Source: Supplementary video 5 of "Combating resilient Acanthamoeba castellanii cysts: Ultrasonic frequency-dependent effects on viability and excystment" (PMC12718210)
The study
The authors expose cysts of the free-living amoeba A. castellanii in water to low-frequency (20 kHz) or high-frequency (500 kHz) ultrasound, then count and film them.

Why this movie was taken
Cysts are followed in PYG growth medium. The file has no descriptive caption; by order in the text it is probably "20 min high frequency ultrasound + scavenger" (1 % tert-butanol, a hydroxyl radical scavenger), but this is unsure: it could be another of the five conditions (untreated, 20 or 90 min low frequency, 20 min high frequency). Grey transmitted-light-type images, 40x objective, no fluorescent marker mentioned. Mature cysts have a double-layered wall; immature or pseudocysts show a single layer. High-frequency samples spent 48 h in medium before filming, then one image every 3 min for 16 h; low-frequency ones about 1,800 images over 16 h. The clock runs 00:00 to 09:49, labelled "min", probably hours:minutes. First and last frames look different, so the field may shift or change. No scale bar seen.

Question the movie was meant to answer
What do the cells do over time in growth medium after this treatment?

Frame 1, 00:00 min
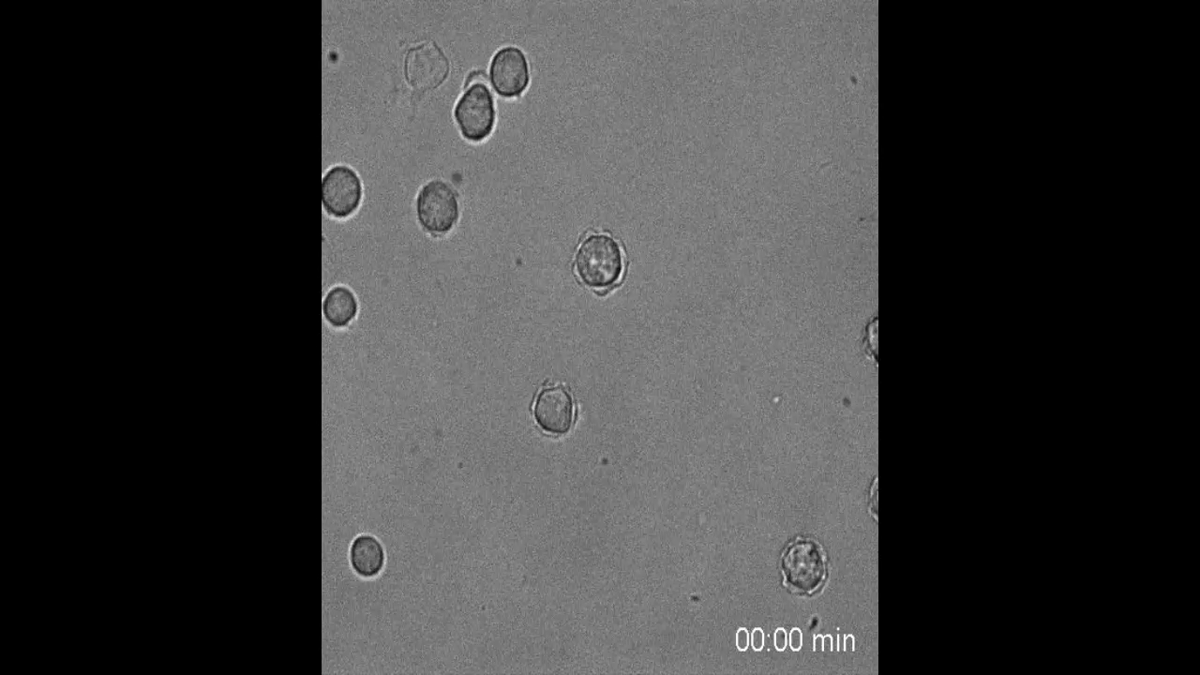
*Acanthamoeba castellanii* survives hardship by rounding up, shutting down most of its metabolism and sealing itself in a two-layered wall. In other work, this wall is a wrinkled outer ectocyst around a cellulose-rich endocyst, the two meeting at plugged pores (ostioles). When food returns, a living amoeba normally reactivates, loosens from the wall, opens a plug and squeezes out as a crawling, feeding trophozoite. PYG medium supplies that food, so the movie asks which cells can still complete this programme after treatment. If this is the scavenger condition, which is unsure, it also tests whether hydroxyl radicals made by high-frequency ultrasound cause the harm.

The population is mixed and mostly dormant-looking at this point. Three complete cells keep the mature form, a rumpled ectocyst standing off the inner body, and two of them have coarsely granular contents. Several others are smooth ovals with one visible boundary, which fits immature cysts or pseudocysts, although rounded amoebae or cells stripped of their ectocyst could look similar. One pale, angular shell seems to hold little cytoplasm, so it is probably an emptied wall, left by excystment or lysis. Another oval cell abuts a thin, cap-like arc, possibly its own shed wall. No cell shows clear acanthopodia, and a single frame cannot separate dormant from dead.

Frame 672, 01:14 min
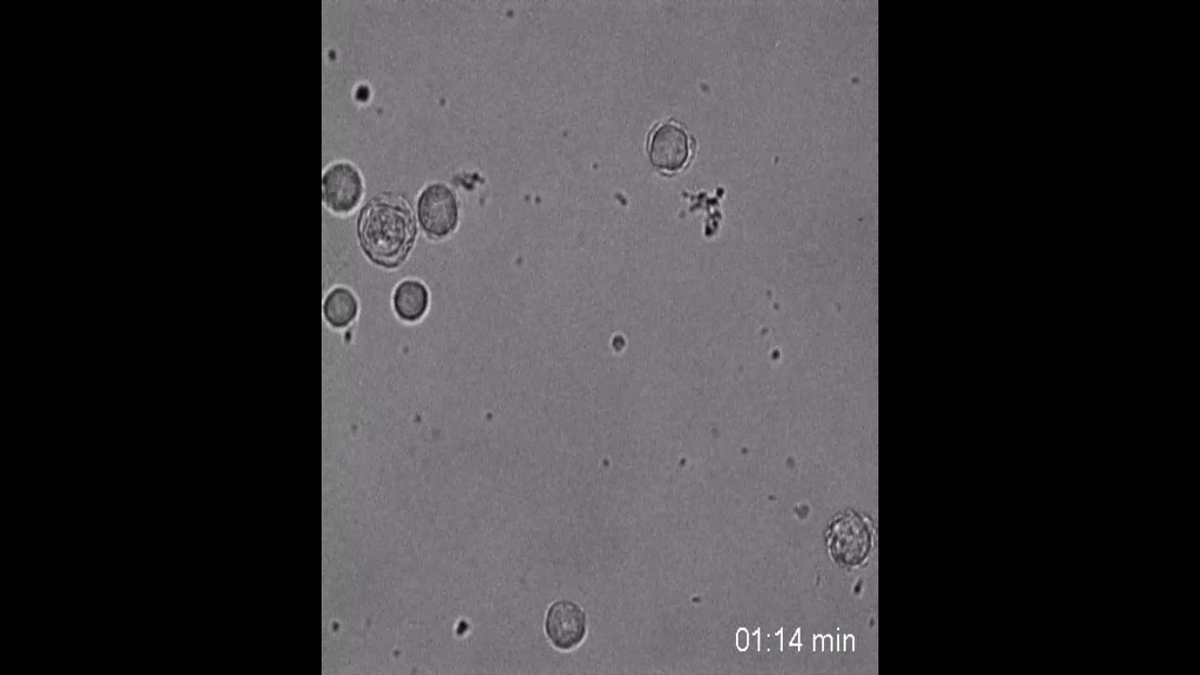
The cysts stay closed over this interval, and the rearrangement of the field looks like passive transport. Loose cysts move in a broadly shared direction, first sideways and then steadily across the field, and a debris clump travels the same way, so flow in the medium is probably carrying them. A crawling trophozoite would extend a lamellipodium and acanthopodia and keep reshaping, whereas these cells keep their outlines. Three single-walled ovals stay put, probably stuck to the surface, and show no budding, swelling or opening.

The cell with the cap-like arc drifts out of the field with the arc still beside it, so the arc is attached, which fits, but does not prove, a partly shed wall. A large newcomer drifts in, with several nested contours around coarse contents. These could be separated wall layers around a shrunken amoeba, dead or dormant.

Food alone has therefore not triggered visible excystment here, but inactivity cannot distinguish persistent dormancy from death.

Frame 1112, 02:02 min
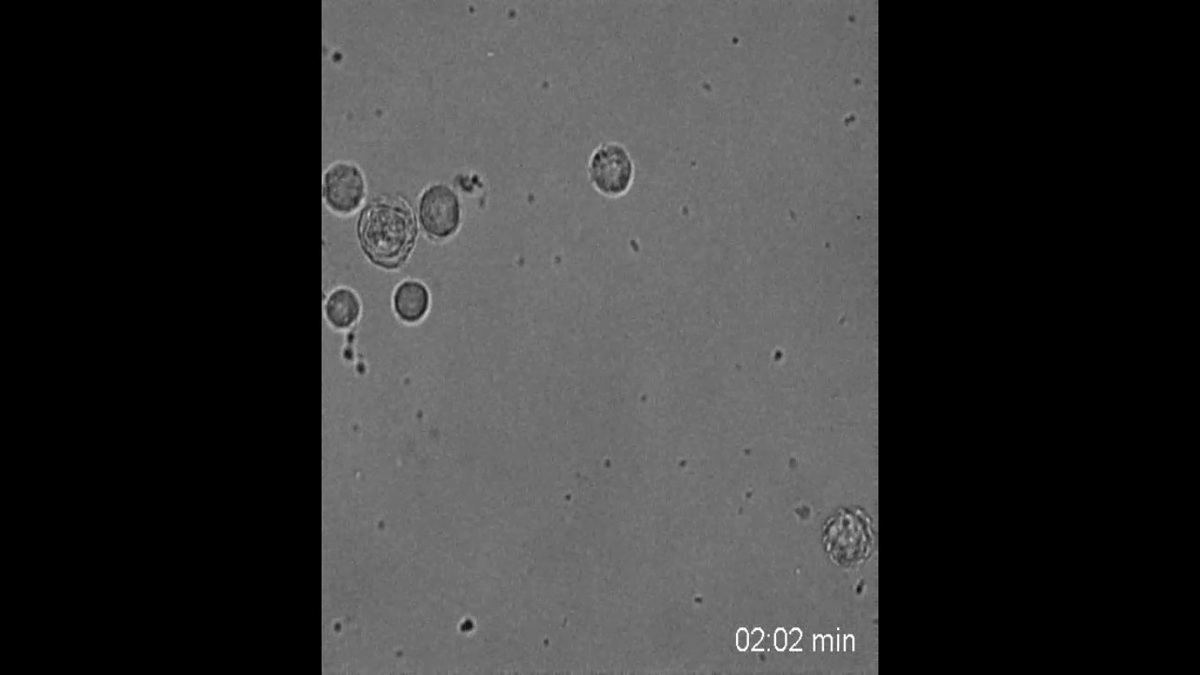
The amoebae remain closed for another stretch in food. No plug opens, no wall empties and no cell puts out a pseudopod, so the excystment programme has not visibly started.

Flow still accounts for most of the movement. A loose mature cyst, a debris clump and a single-walled oval cell all swerve the same way between 01:22 and 01:30. The cyst and clump then leave the field, while the oval cell travels far across it and slows. Their speeds differ, probably because they ride at different heights or touch the surface.

That oval cell is the one to watch. A bright spot shows inside it at 01:18, and by about 01:27 its finely textured contents have become coarse and dark-spotted. They stay coarse, with the spots in different places each time, while its outline remains smooth. Vacuoles or storage granules may be regrouping, in early reactivation or in degeneration, but rolling of this drifting cell or a change in focal height could show the same thing. The attached ovals and the many-layered cyst beside them keep their form, as expected of either dormant or dead cells.

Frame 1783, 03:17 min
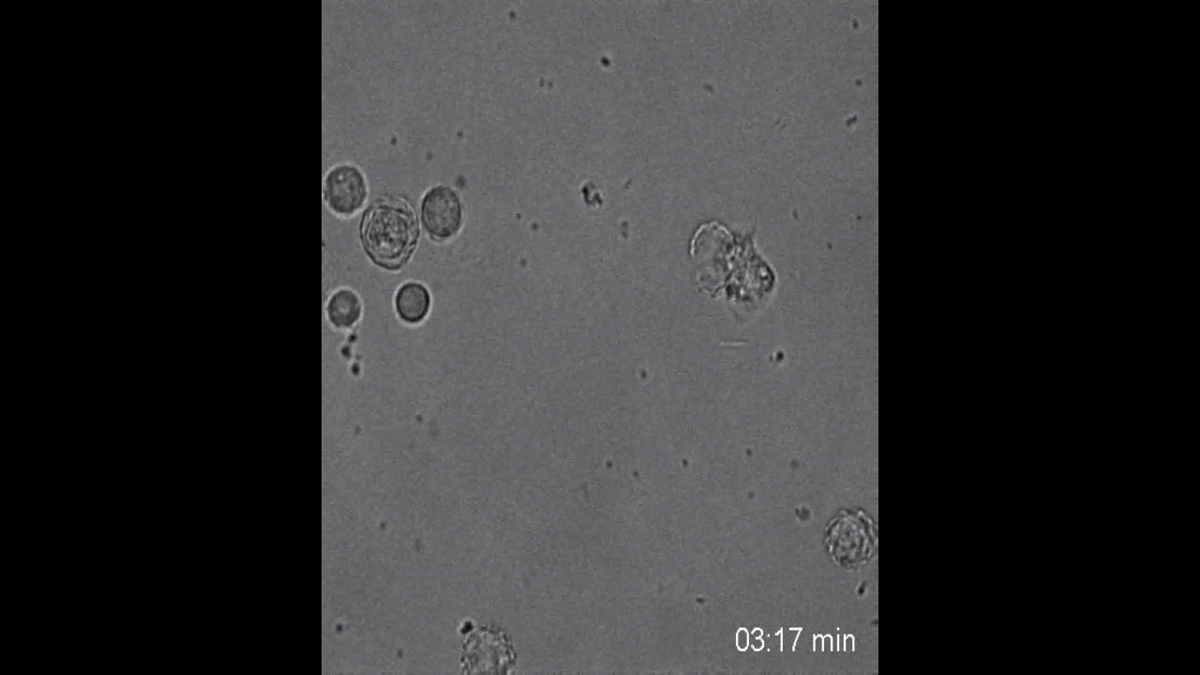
The first active amoeba now appears among closed cysts, probably a trophozoite crawling with an emptied wall. It enters at the field margin beside the attached cysts by 03:09 and passes close to them, covering about one cyst width per clock minute. It is a two-part body: a thin, curved, mostly pale shell joined to a coarse, vacuole-rich mass. The mass spreads, lobes and gathers again at every minute while the shell keeps its size. By 03:17 it has a ragged point on one side and a faint, clear fringe on the other, probably an acanthopodium and a hyaline lamellipodium. A burst cyst with extruded cytoplasm could look similar in one view, but would hardly keep reshaping. It enters already in this form, so excystment itself was not seen.

The amoeba also moves what it touches. At 03:12 and 03:13 it passes over the debris clump that had lain beside an attached oval, drags it inward and leaves it behind by 03:16. Adhesion to its surface and actomyosin traction probably did the pulling.

The coarse-textured oval drifts out of the field by 02:40, still smooth and closed, so its fate is unresolved. A rumpled cyst drifts in slowly without opening, and the attached cysts stay unchanged.

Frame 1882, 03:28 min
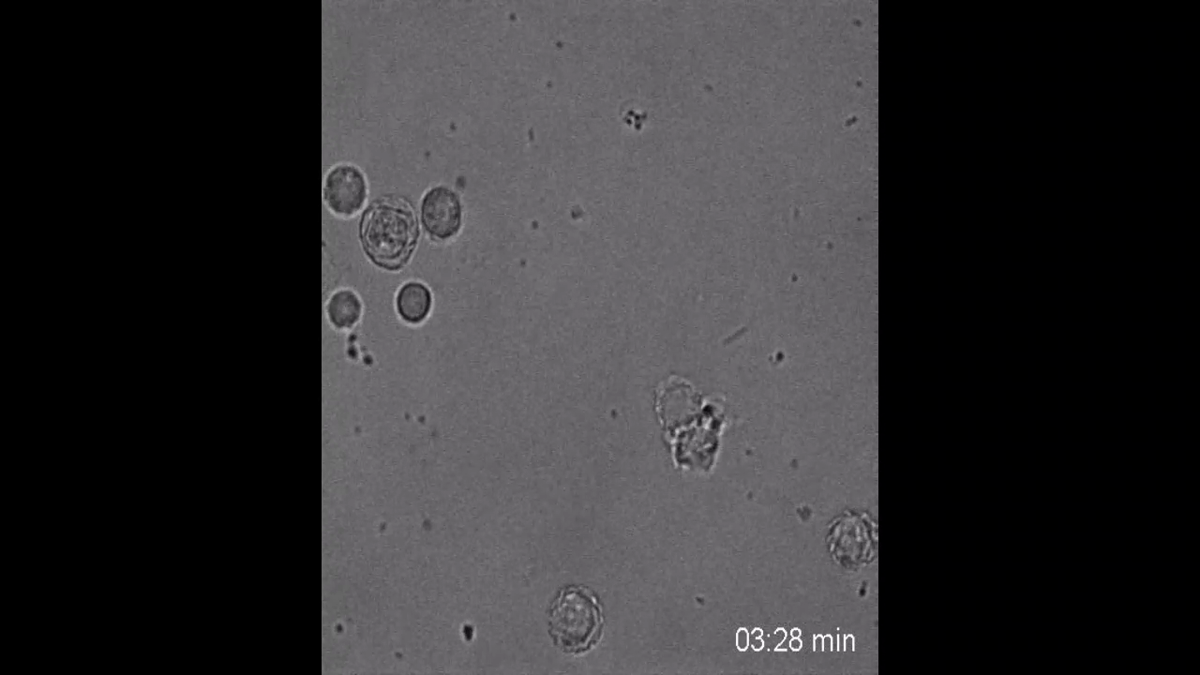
The two-part body is almost certainly a living trophozoite, so at least one *Acanthamoeba* here can crawl in growth medium. It turns back on its own path, first away from its starting point, then back close to it by 03:26, then away again, while the attached cysts stay put and the loose clump and rumpled cyst take other courses. Flow alone would hardly do this. The granular mass leads in each direction, reshaping its ragged edge and putting out lobes by 03:24, and the pale shell swings round behind it. Actin-driven protrusion at the front probably pulls the body along. This makes the burst-cyst reading unlikely.

The shell keeps its thin, scalloped rim throughout, so it is probably an emptied cyst wall, its own or another cell's, still stuck to it. Its origin remains unseen.

The rumpled cyst drifts fully into view but stays closed, as do the attached cells, so activity is very uneven across the population.

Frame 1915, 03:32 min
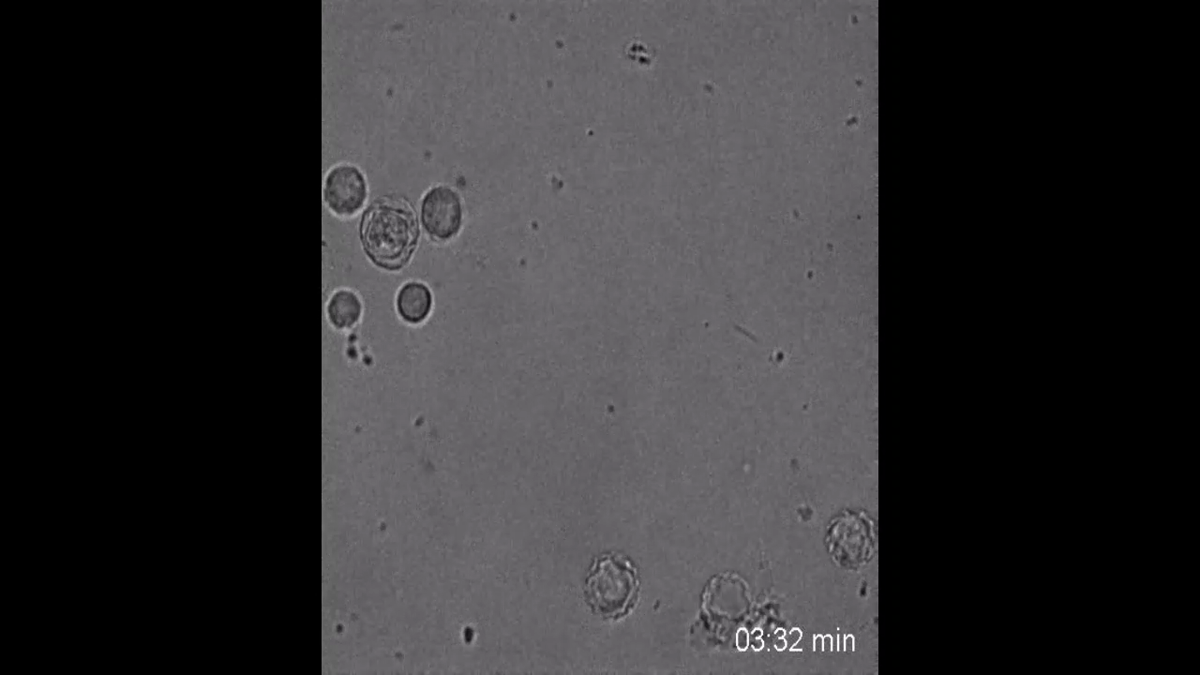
The trophozoite is migrating actively, changing shape from minute to minute as it carries the pale shell. It gathers into a broad crescent at 03:29, becomes ragged at 03:30, and by 03:31 has flattened into two spread lobes with a concave edge between them. The lobes probably form where actin polymerises at two competing fronts while myosin draws in the edge between them. A fine strand trails behind from 03:30, probably a retraction fibre still stuck to the surface, and a clear round spot at 03:31 could be a vacuole. The cell moves against the drift that carries the rumpled cyst and the loose clump the other way, which strengthens the case for crawling.

The shell keeps its size and stiff scalloped rim while cytoplasm shifts around its base. This fits an emptied wall, though whether the amoeba is still leaving it, is merely stuck to it or is trying to engulf it remains open. The attached cysts stay closed.

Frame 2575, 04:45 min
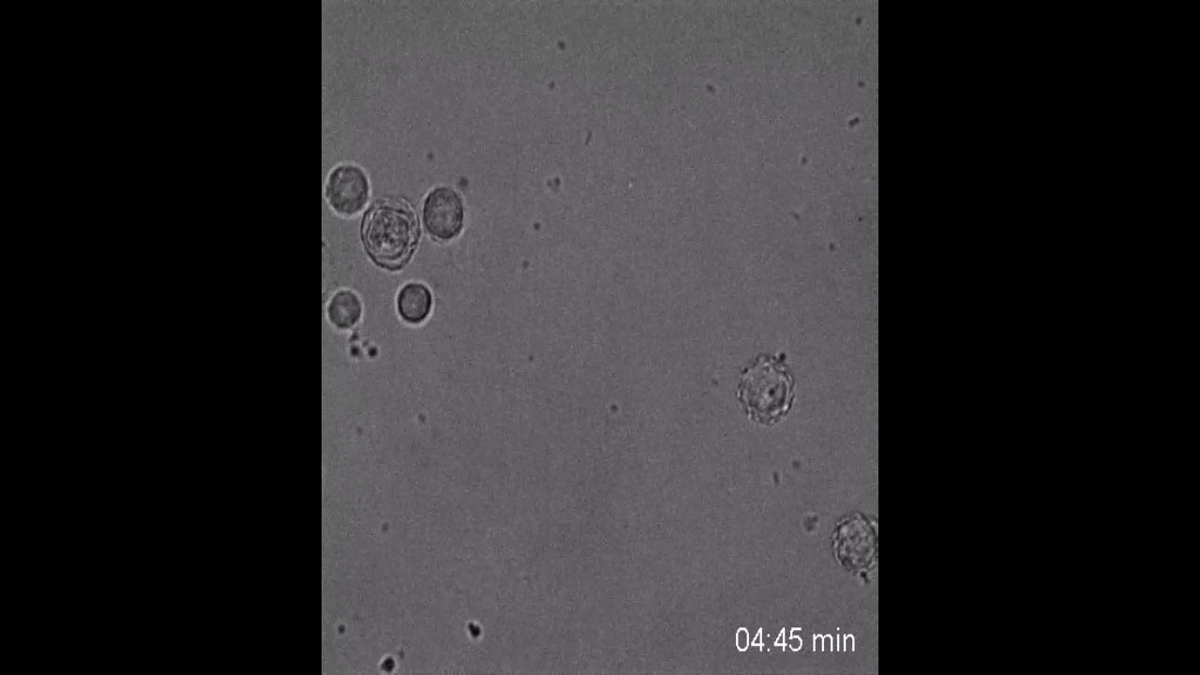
The trophozoite crawls out of the field by 03:35 with the empty shell still attached, and it does not return by 04:45, so whether it drops the shell or goes on to feed stays unknown. What remains is closed cysts, and none visibly begins excystment.

The loose mature cyst travels up the field, slows between 03:56 and 04:08, moves on until 04:21, then turns back and comes to lie beside a particle that has stayed put. It keeps its complete, rumpled ectocyst and shows no pseudopod, so flow or convection probably carries it. This reversal by a closed cyst weakens my earlier use of turning back as evidence for crawling; the trophozoite's repeated reshaping is the stronger evidence.

Inside this cyst, a bright spot at 03:56 gives way to a dark one by 04:33, which tumbling could explain while the cyst travels. Once it has come to rest, the dark body still fades and returns, present at 04:35, 04:40 and 04:45 but lost between, while the wall and the particle against it keep their places. A vacuole filling and emptying, or a granule moving through live cytoplasm, could do this; a droplet bobbing through focus remains possible.

The second mature cyst and the attached cells hold position and form, still either dormant or dead.

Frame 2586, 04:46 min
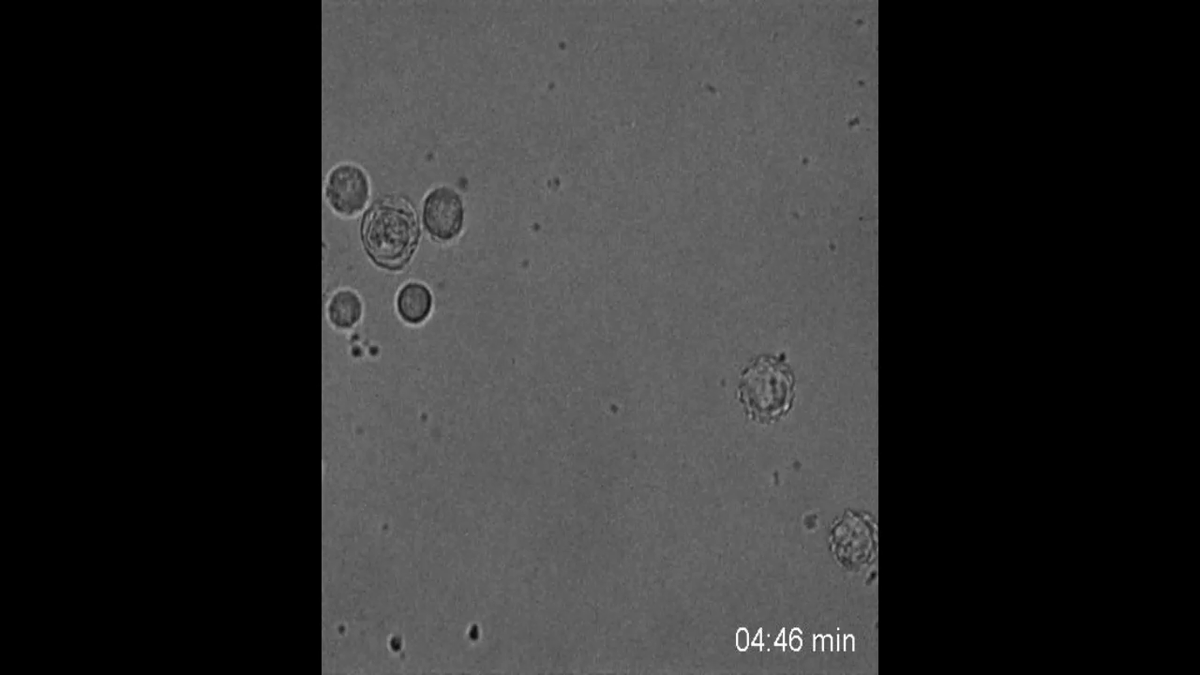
The mature cyst with the dark inner spot may hold a living amoeba, because its contents rearrange while its wall stays still. A second dark granule or fold appears in line with the first, and faint streaks form on the other side of the body. The scalloped ectocyst, the particle stuck to it and a bright point on its rim all keep their places. This makes tumbling, one of my earlier explanations, unlikely for this step. Cytoplasmic movement inside the endocyst could be doing it, and in other work such stirring can precede excystment. Brownian motion of granules in a dead cell, or a slight focal change, remains possible, and one step cannot settle it. No plug opens and no pseudopod emerges.

The mature cyst at the field edge shifts and probably turns slightly, since the particle beside it moves the opposite way, so its changed interior says little. The attached ovals and the many-layered cyst show no visible change.

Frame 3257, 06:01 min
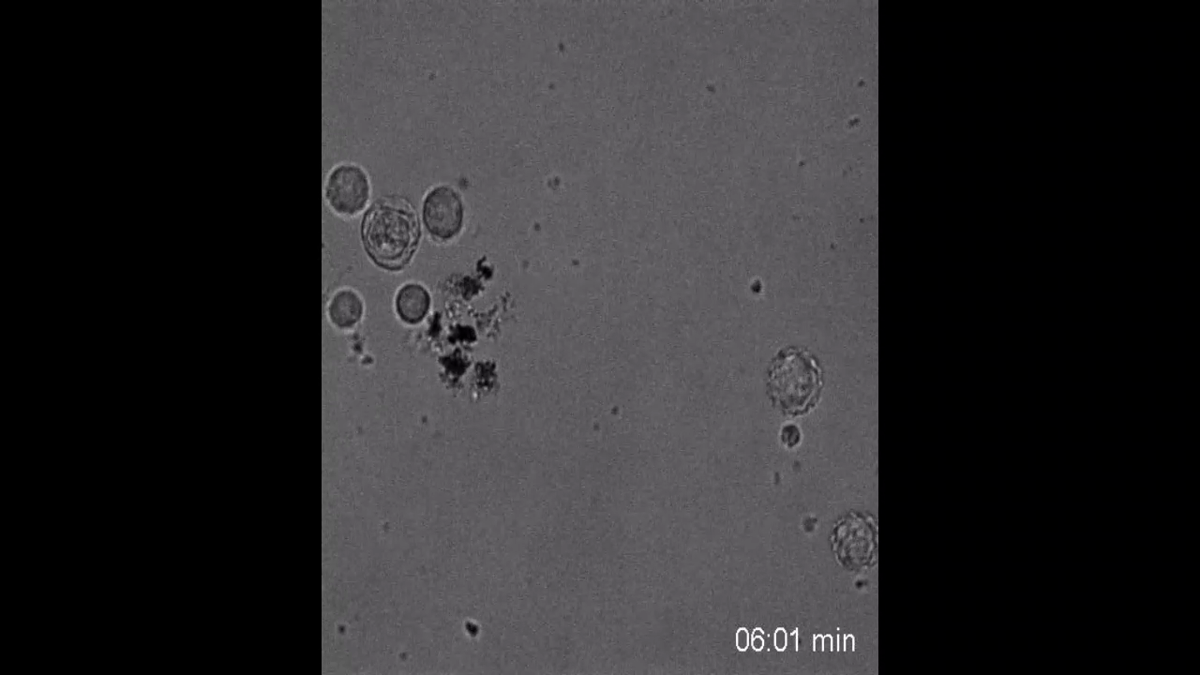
The mature cyst with the dark inner body probably holds a living amoeba, because a round compartment forms, fills and disappears inside a wall that stays still. The cyst shifts and turns between 04:49 and 04:50, losing its adherent particle, but then lies almost still with the same wall features. Inside it, dark round bodies become one large one by 04:55, edged by a bright rim, and at 04:56 it is gone. Smaller ones return near the same side, notably from 05:21 to 05:23 and again between 05:31 and 06:00, slowly changing place. A contractile vacuole collecting and expelling water would look like this; a refractile droplet moving through focus is the main alternative. In other work, a pulsating contractile vacuole is the first sign of excystment in the ciliate *Colpoda* [PMC4070682]. Here no plug opens, no wall empties and no pseudopod emerges.

Flow brings in material from outside the field. A large, dark, lumpy aggregate enters by 05:15 and lodges beside an attached oval by 05:36, keeping the arrangement of its lumps, so it is probably debris, perhaps including remains of lysed cells. A small round body now beside the mature cyst arrived with the drift, passing the edge cyst on its way, so it is neither a bud nor an amoeba leaving this cyst.

The attached ovals and many-layered cyst keep their form.

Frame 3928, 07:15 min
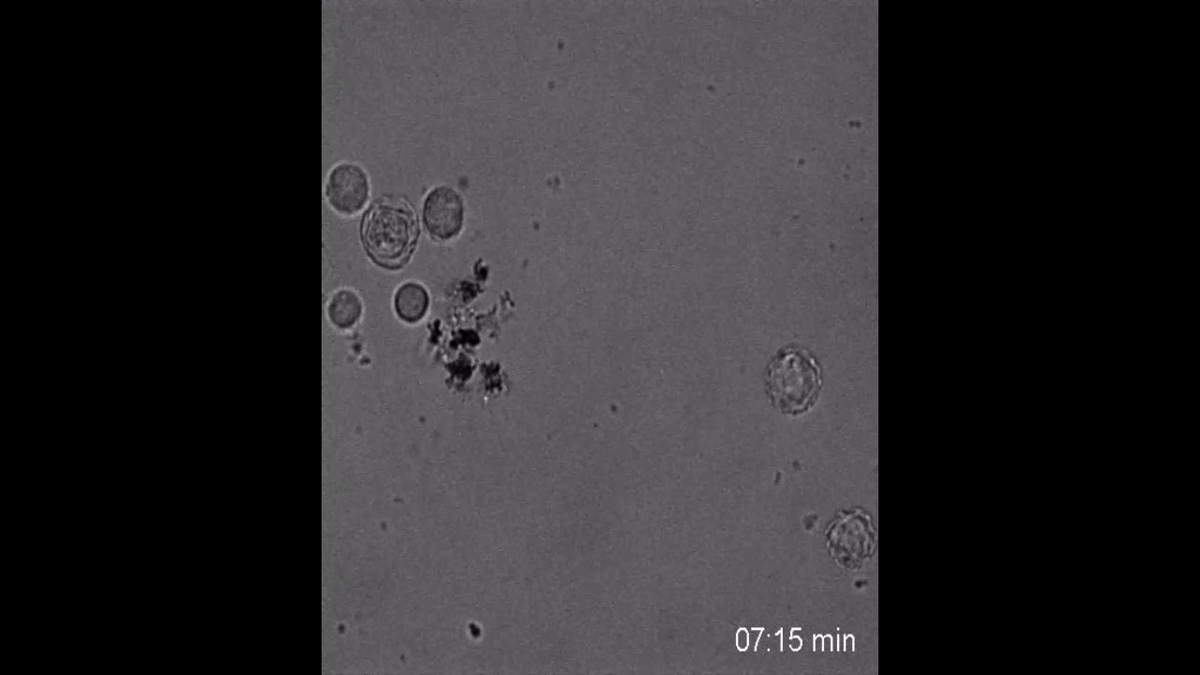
The amoebae remain sealed for over another clock hour in food, and none opens a plug, puts out a pseudopod or leaves an emptied wall. The small round body parts from the mature cyst by 06:13, swings outward and up, and is gone by 06:38. It stays compact and a loose particle also drifts up the field, so it was probably a passing body carried by flow.

Inside the walls the cells now fall into two kinds. The mature cyst and the attached ovals beside the many-layered cyst and near the aggregate keep rearranging their contents from minute to minute while their outlines stay still; small bright spots come and go in two ovals, as at 06:13 and 06:26. The many-layered cyst, in the same focal view, keeps the same internal pattern throughout, so a general focus flicker cannot explain the difference. Granules and small vacuoles are probably moving through fluid cytoplasm in the first kind, as in living cells, although Brownian motion in a dead cell with liquid contents remains possible. The fixed contents of the many-layered cyst fit deep dormancy, gelled cytoplasm or death.

In the mature cyst the dark vacuole-like body fades after about 06:10 and shows again from about 07:13.

The edge cyst shifts slightly inward and its interior pattern changes, probably because it turns. The dark aggregate loosens a little but crawls nowhere, which supports debris.

